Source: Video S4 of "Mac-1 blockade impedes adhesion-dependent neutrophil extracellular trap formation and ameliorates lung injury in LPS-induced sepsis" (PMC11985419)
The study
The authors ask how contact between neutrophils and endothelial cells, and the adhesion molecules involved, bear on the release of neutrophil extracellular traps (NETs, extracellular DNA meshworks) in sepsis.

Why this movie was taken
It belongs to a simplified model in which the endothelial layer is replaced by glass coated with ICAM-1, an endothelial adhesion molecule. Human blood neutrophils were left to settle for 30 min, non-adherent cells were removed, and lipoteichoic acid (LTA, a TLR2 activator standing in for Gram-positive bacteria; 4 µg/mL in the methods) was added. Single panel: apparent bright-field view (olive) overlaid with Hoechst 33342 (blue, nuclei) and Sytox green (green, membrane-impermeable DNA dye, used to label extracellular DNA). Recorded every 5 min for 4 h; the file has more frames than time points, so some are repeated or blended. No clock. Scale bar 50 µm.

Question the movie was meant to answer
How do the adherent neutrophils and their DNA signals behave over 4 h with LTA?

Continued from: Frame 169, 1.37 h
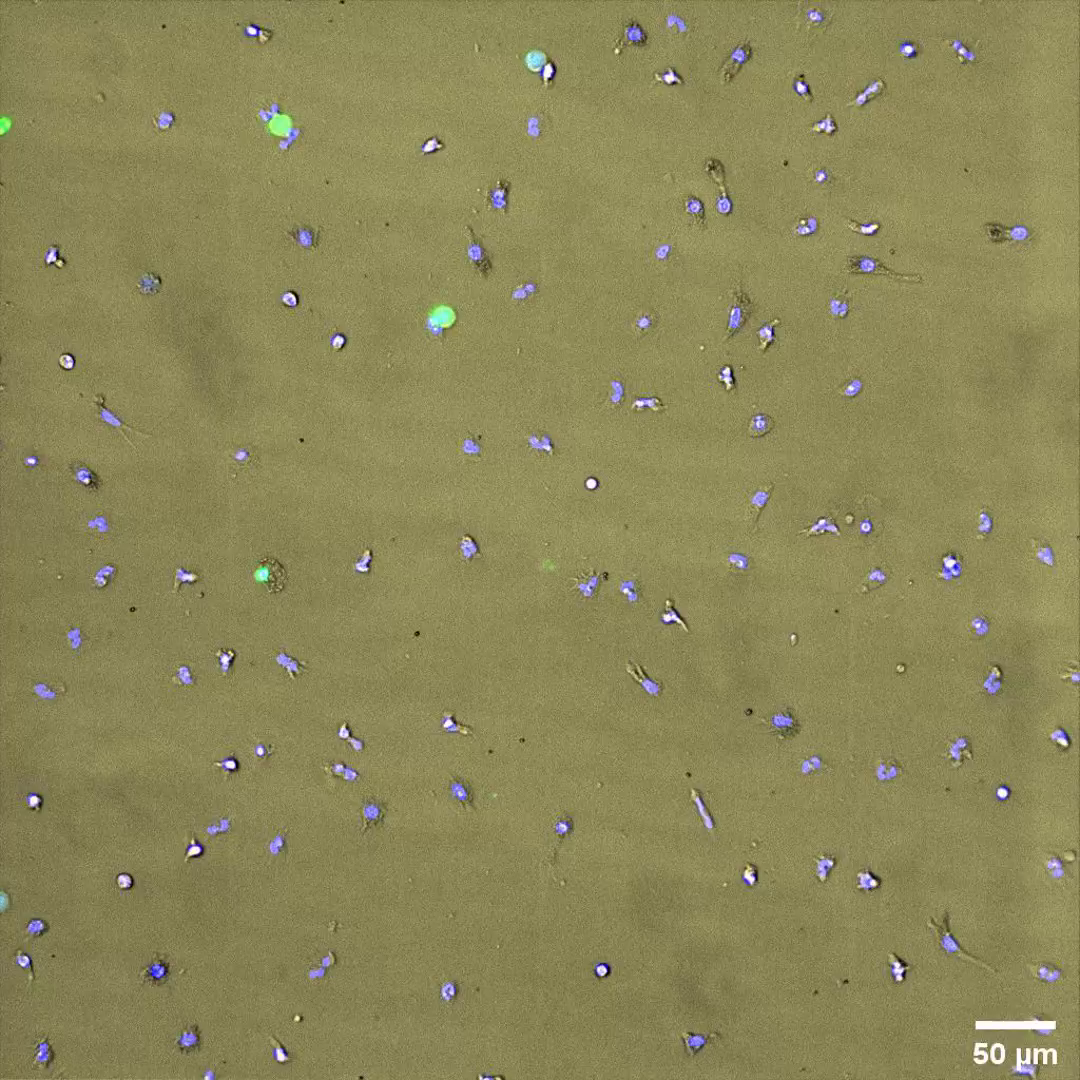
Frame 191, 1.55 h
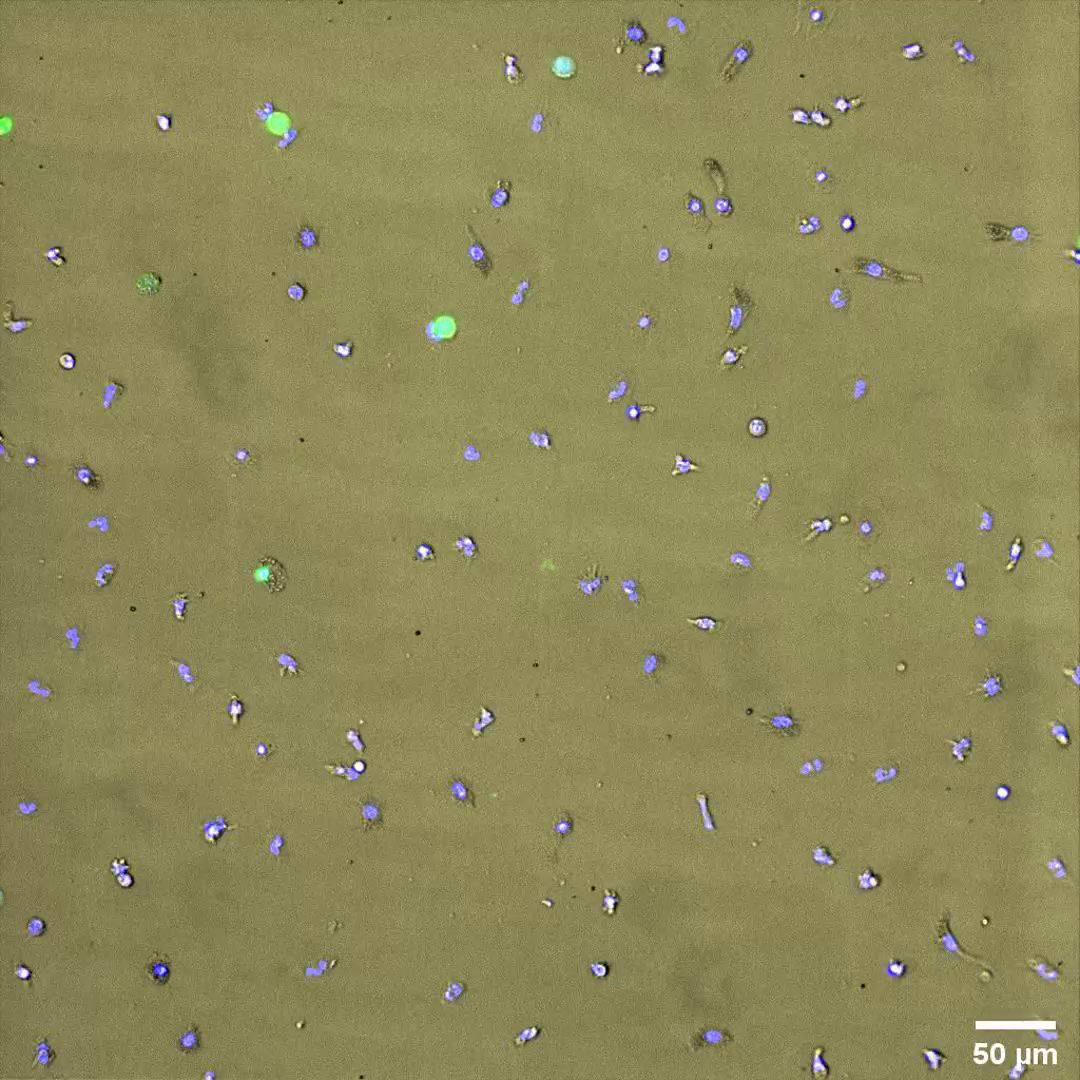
The neutrophil that had diffused its chromatin in place now loses its membrane barrier. Sytox rises stepwise through its round, granular body while the Hoechst signal fades from view, probably because Sytox competes for or quenches Hoechst on the DNA. Decondensation before permeabilisation is the order known for lytic NET formation, so this strengthens that reading. But the DNA stays within the cell outline, about 16 µm across, so release is not shown and necrosis remains possible.

It is still one cell. Most others keep compact, Sytox-negative nuclei. Two anchored cells pull in their long processes, and the cell with the thin skirt contracts into a sharp-edged disc, probably as distal integrin bonds release and actomyosin pulls inward; its nucleus excludes Sytox.

A blurred Sytox-bright body appears at about 1.50 h and is gone by 1.55 h, so it was probably drifting in the fluid. The mainly Hoechst-stained body shifts about 17 µm and parts from its neutrophil. Both support a floating origin for such bodies.

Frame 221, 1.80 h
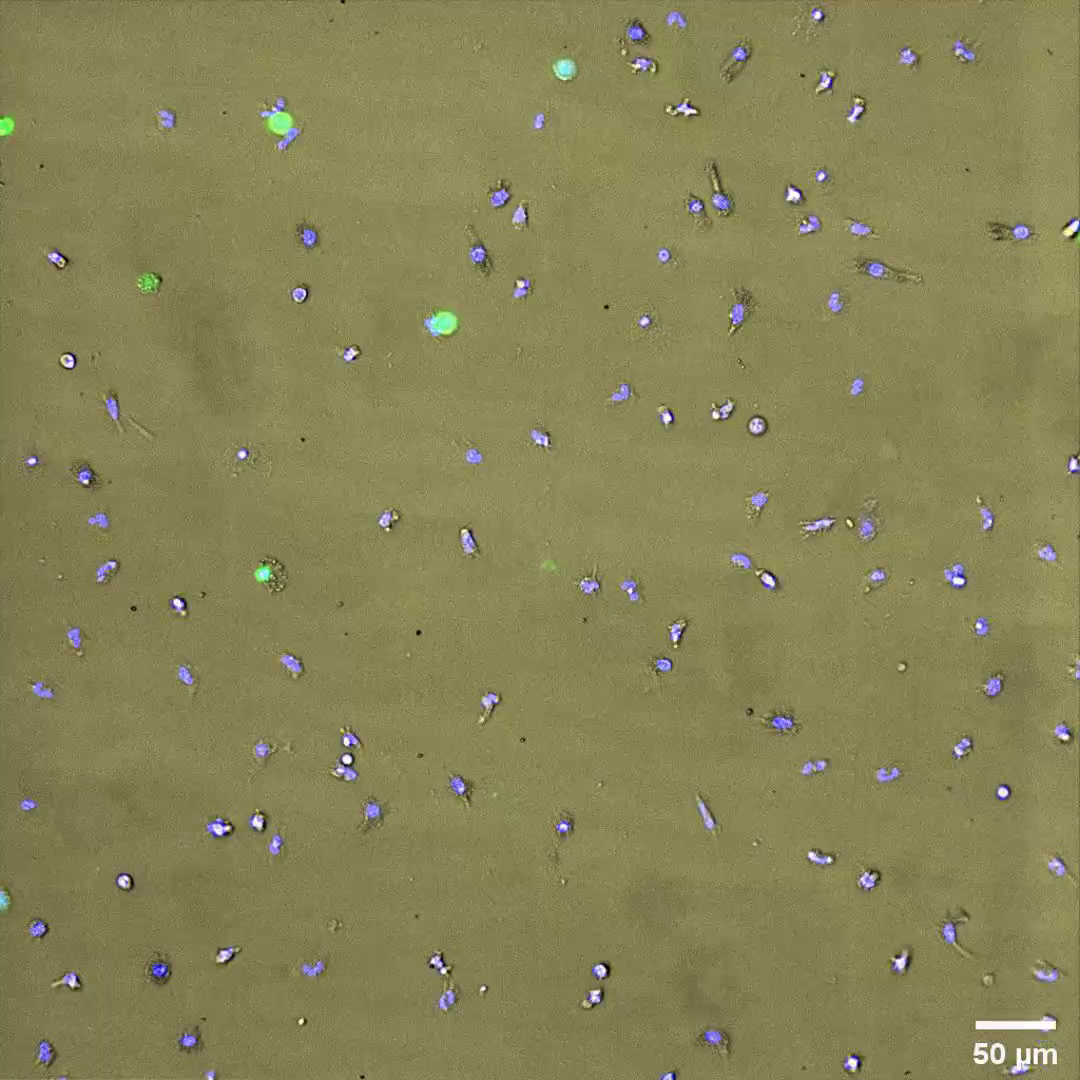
A second adherent neutrophil now begins to loosen its nucleus, while the first permeabilised cell takes up more Sytox but still holds its DNA in. Right of mid-field, a cell whose small, compact nucleus sat in a wide, thin skirt turns granular from about 1.7 h, and its Hoechst signal spreads to about twice its area and becomes speckled; Sytox stays out. This is probably early decondensation, though flattening under a spreading cell could contribute.

In the permeabilised cell the Sytox signal becomes brighter and more lumpy across a body about 15 µm wide, with no strands or halo. Dye is probably still reaching decondensed chromatin trapped by membrane remnants and cytoskeleton, so this fits a NET stalled before release, or necrosis. The granular cell's Sytox also remains confined to its small nucleus.

Other neutrophils keep migrating. One refractile cell probably crosses about 50 µm of bare ICAM-1, climbs onto a spread cell, slides off and reaches the next flat cell, covering roughly another 50 µm in 10 min; both flat cells keep Sytox-negative nuclei. Two compact cells spread again into wide, thin skirts, so contraction is not in itself a step toward death. A cell on the left leaves a strand about 20 µm long that stains with neither dye: probably a retraction fibre of membrane, not a NET.

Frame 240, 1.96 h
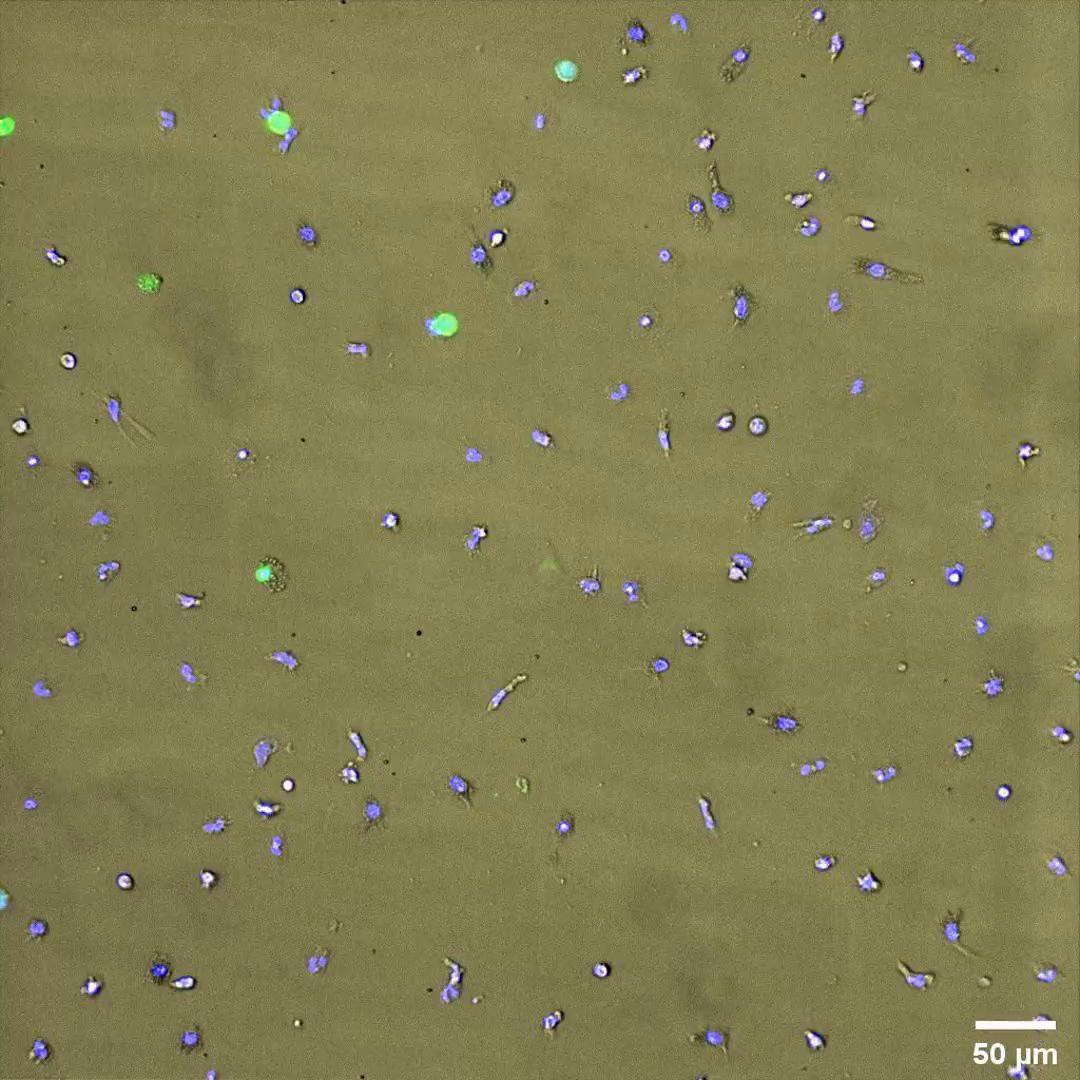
The field still shows no NET wave, but a third adherent neutrophil is now altering its nucleus in place. Low on the left, a cell flattens by 1.88 h, and its Hoechst area roughly doubles and pales while Sytox stays out. This could be early decondensation, or simply a nucleus flattened as the cell spreads; later dye entry would favour the first. The granular cell right of mid-field keeps its broadened, speckled Hoechst signal and also excludes Sytox. The permeabilised neutrophil and the flat granular cell on the left keep their Sytox confined, so neither has visibly released a NET.

Other neutrophils keep meeting and parting: one refractile cell climbs onto a flat neighbour, others arrive beside anchored cells, and those hosts' nuclei stay Sytox-negative. One migrant stretches to about 30 µm, probably because its front advances before its rear releases. The left-hand cell now trails two fibres without visible DNA dye, supporting the retraction-fibre reading. A thin skirt shrinks, leaving small fragments, probably as its adhesions tear. A faint, granular ring without a nucleus appears lower mid-field; it is probably a membrane remnant, and its weak signal cannot establish a NET.

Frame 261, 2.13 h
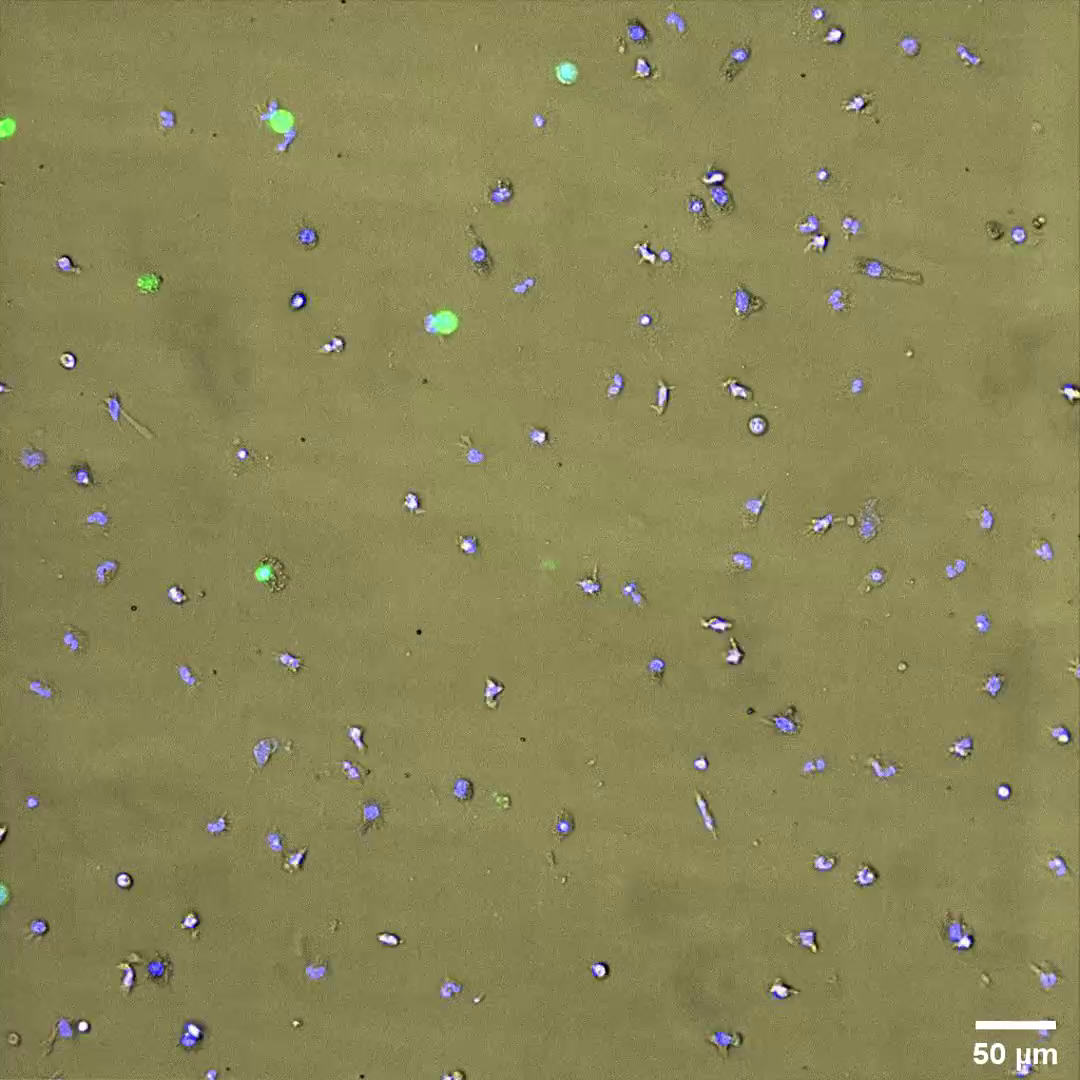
Just past halfway, a fourth adherent neutrophil broadens its nucleus in place, yet none of these newer cells has lost its membrane barrier. Near the left edge, a small, compact nucleus nearly doubles its area within one sampling step and becomes paler as the cell flattens; this could be spreading or early decondensation, and only later dye entry would separate them. The lower-left cell with the widened, pale nucleus and the granular cell right of mid-field have not advanced: Sytox stays out of both. The permeabilised neutrophil and the flat granular cell still hold their Sytox signal in.

Some neutrophils still migrate. The stretched migrant shortens within one sampling step and then spreads again, as expected if its rear adhesions let go and actomyosin pulled the tail in. Refractile cells leave two flat hosts, whose nuclei stay Sytox-negative. In the upper right, the cells at a former contact leave a granular piece about 10 µm across without visible DNA dye, probably cytoplasm or membrane torn off during separation. The faint ring in the lower mid-field shifts about 17 µm, so it is loosely held, supporting debris over an anchored NET. The left-hand cell's two fibres now look like one thicker strand, still without visible dye.

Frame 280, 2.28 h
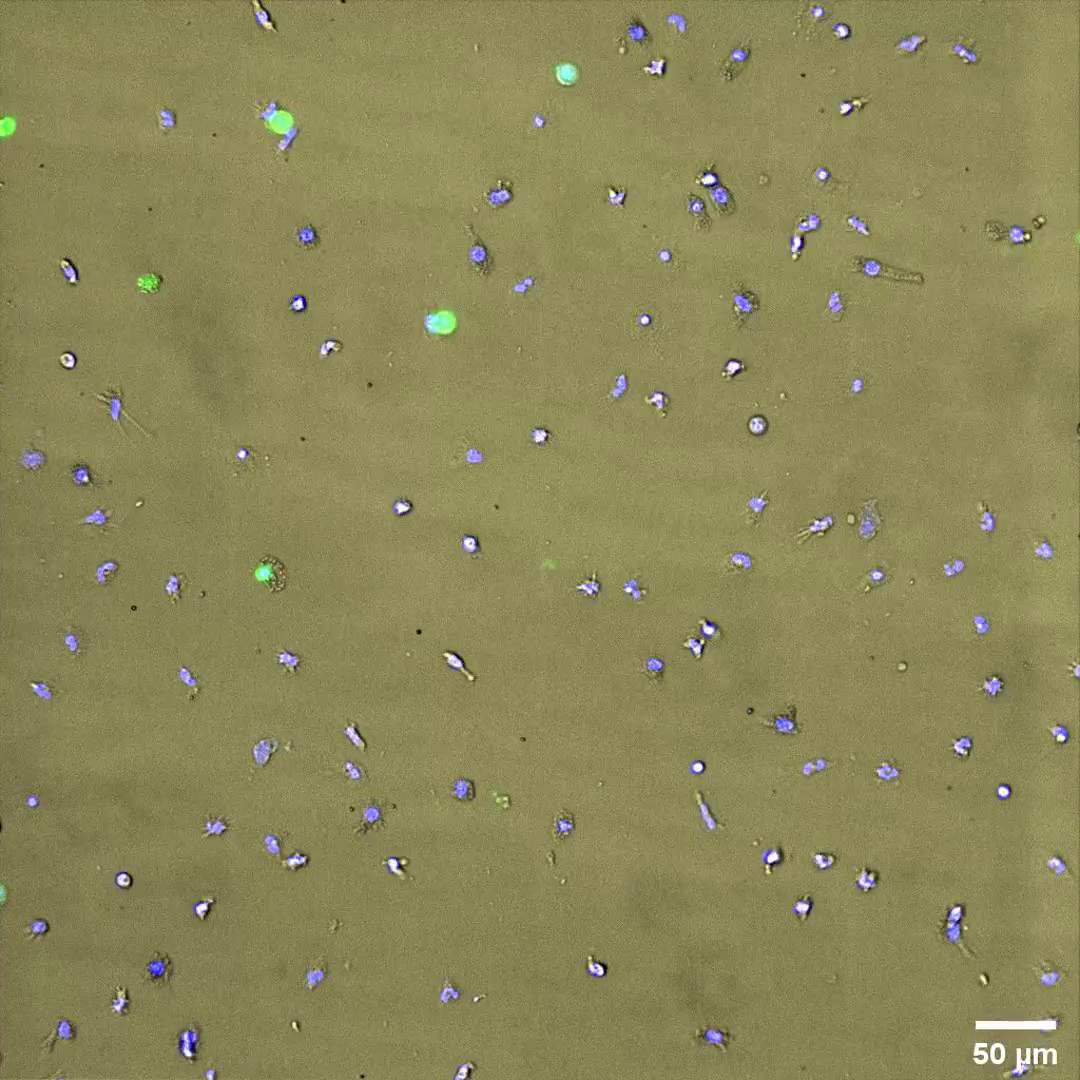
A mobile minority of neutrophils keeps trading partners and shedding adhesions, while most nuclei stay in place and no further cell becomes Sytox-positive. Between samples, a refractile cell beside a small-nucleated neighbour leaves, probably reaching bare ICAM-1 about 40 µm away. Another refractile cell swaps ends on its spread host at lower right, and the host now trails a thin process, probably a rear that has not fully released. A touching pair right of mid-field rearranges but stays together. The exposed hosts' nuclei exclude Sytox, so these contacts have not triggered visible lysis.

On the left, the unstained strand again resolves into thin fibres while the cell fans out processes, which supports membrane tethers over DNA. The upper-right granular piece now joins the neighbouring neutrophil; it may have stayed tethered rather than being torn off, as I suggested at 2.13 h, or been contacted anew.

The three adherent cells with broadened nuclei, at lower left, near the left edge and right of mid-field, still exclude Sytox, and the permeabilised and flat granular cells release no strands. The Sytox sliver returns at the right edge, at the same place as before, so it is probably the same loosely held body.

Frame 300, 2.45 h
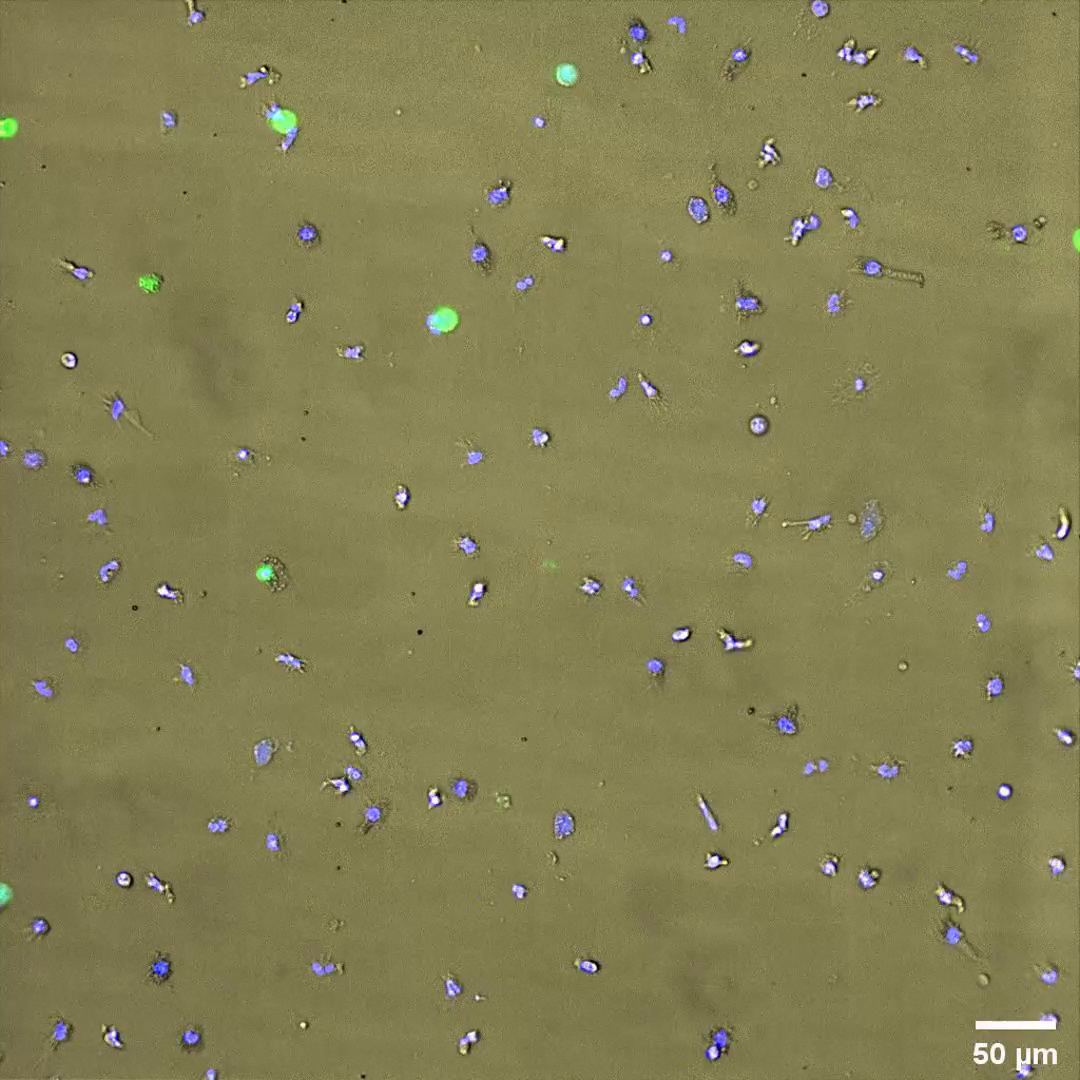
A burst of nuclear broadening now occurs: within about 10 min, four more attached neutrophils change from compact nuclei to smooth or granular bodies with broad, speckled Hoechst signals, and none lets Sytox in. One lies in the lower mid-field; by 2.39 h two in the upper right and one at the top edge follow. One upper-right cell pulls in its tail and takes this form just after a refractile cell leaves the adjacent neighbour. Early decondensation is the better guess, since the cell that later permeabilised also rounded and diffused its Hoechst first, and since the area jumps within single sampling steps. Nuclear flattening under a spreading cell remains possible: the pale lower-left nucleus still excludes Sytox half an hour after widening, as does the granular cell right of mid-field.

Migration continues. The touching refractile pair right of mid-field separates, and the lower-right passenger moves off its host's nucleus, leaving it Sytox-negative. A spread cell replaces several fine prongs with one knobbed process about 20 µm long, probably a tether held at its tip by remaining adhesions.

The permeabilised and flat granular cells release no strands. A faint Sytox blur at the left edge comes and goes, probably floating material.

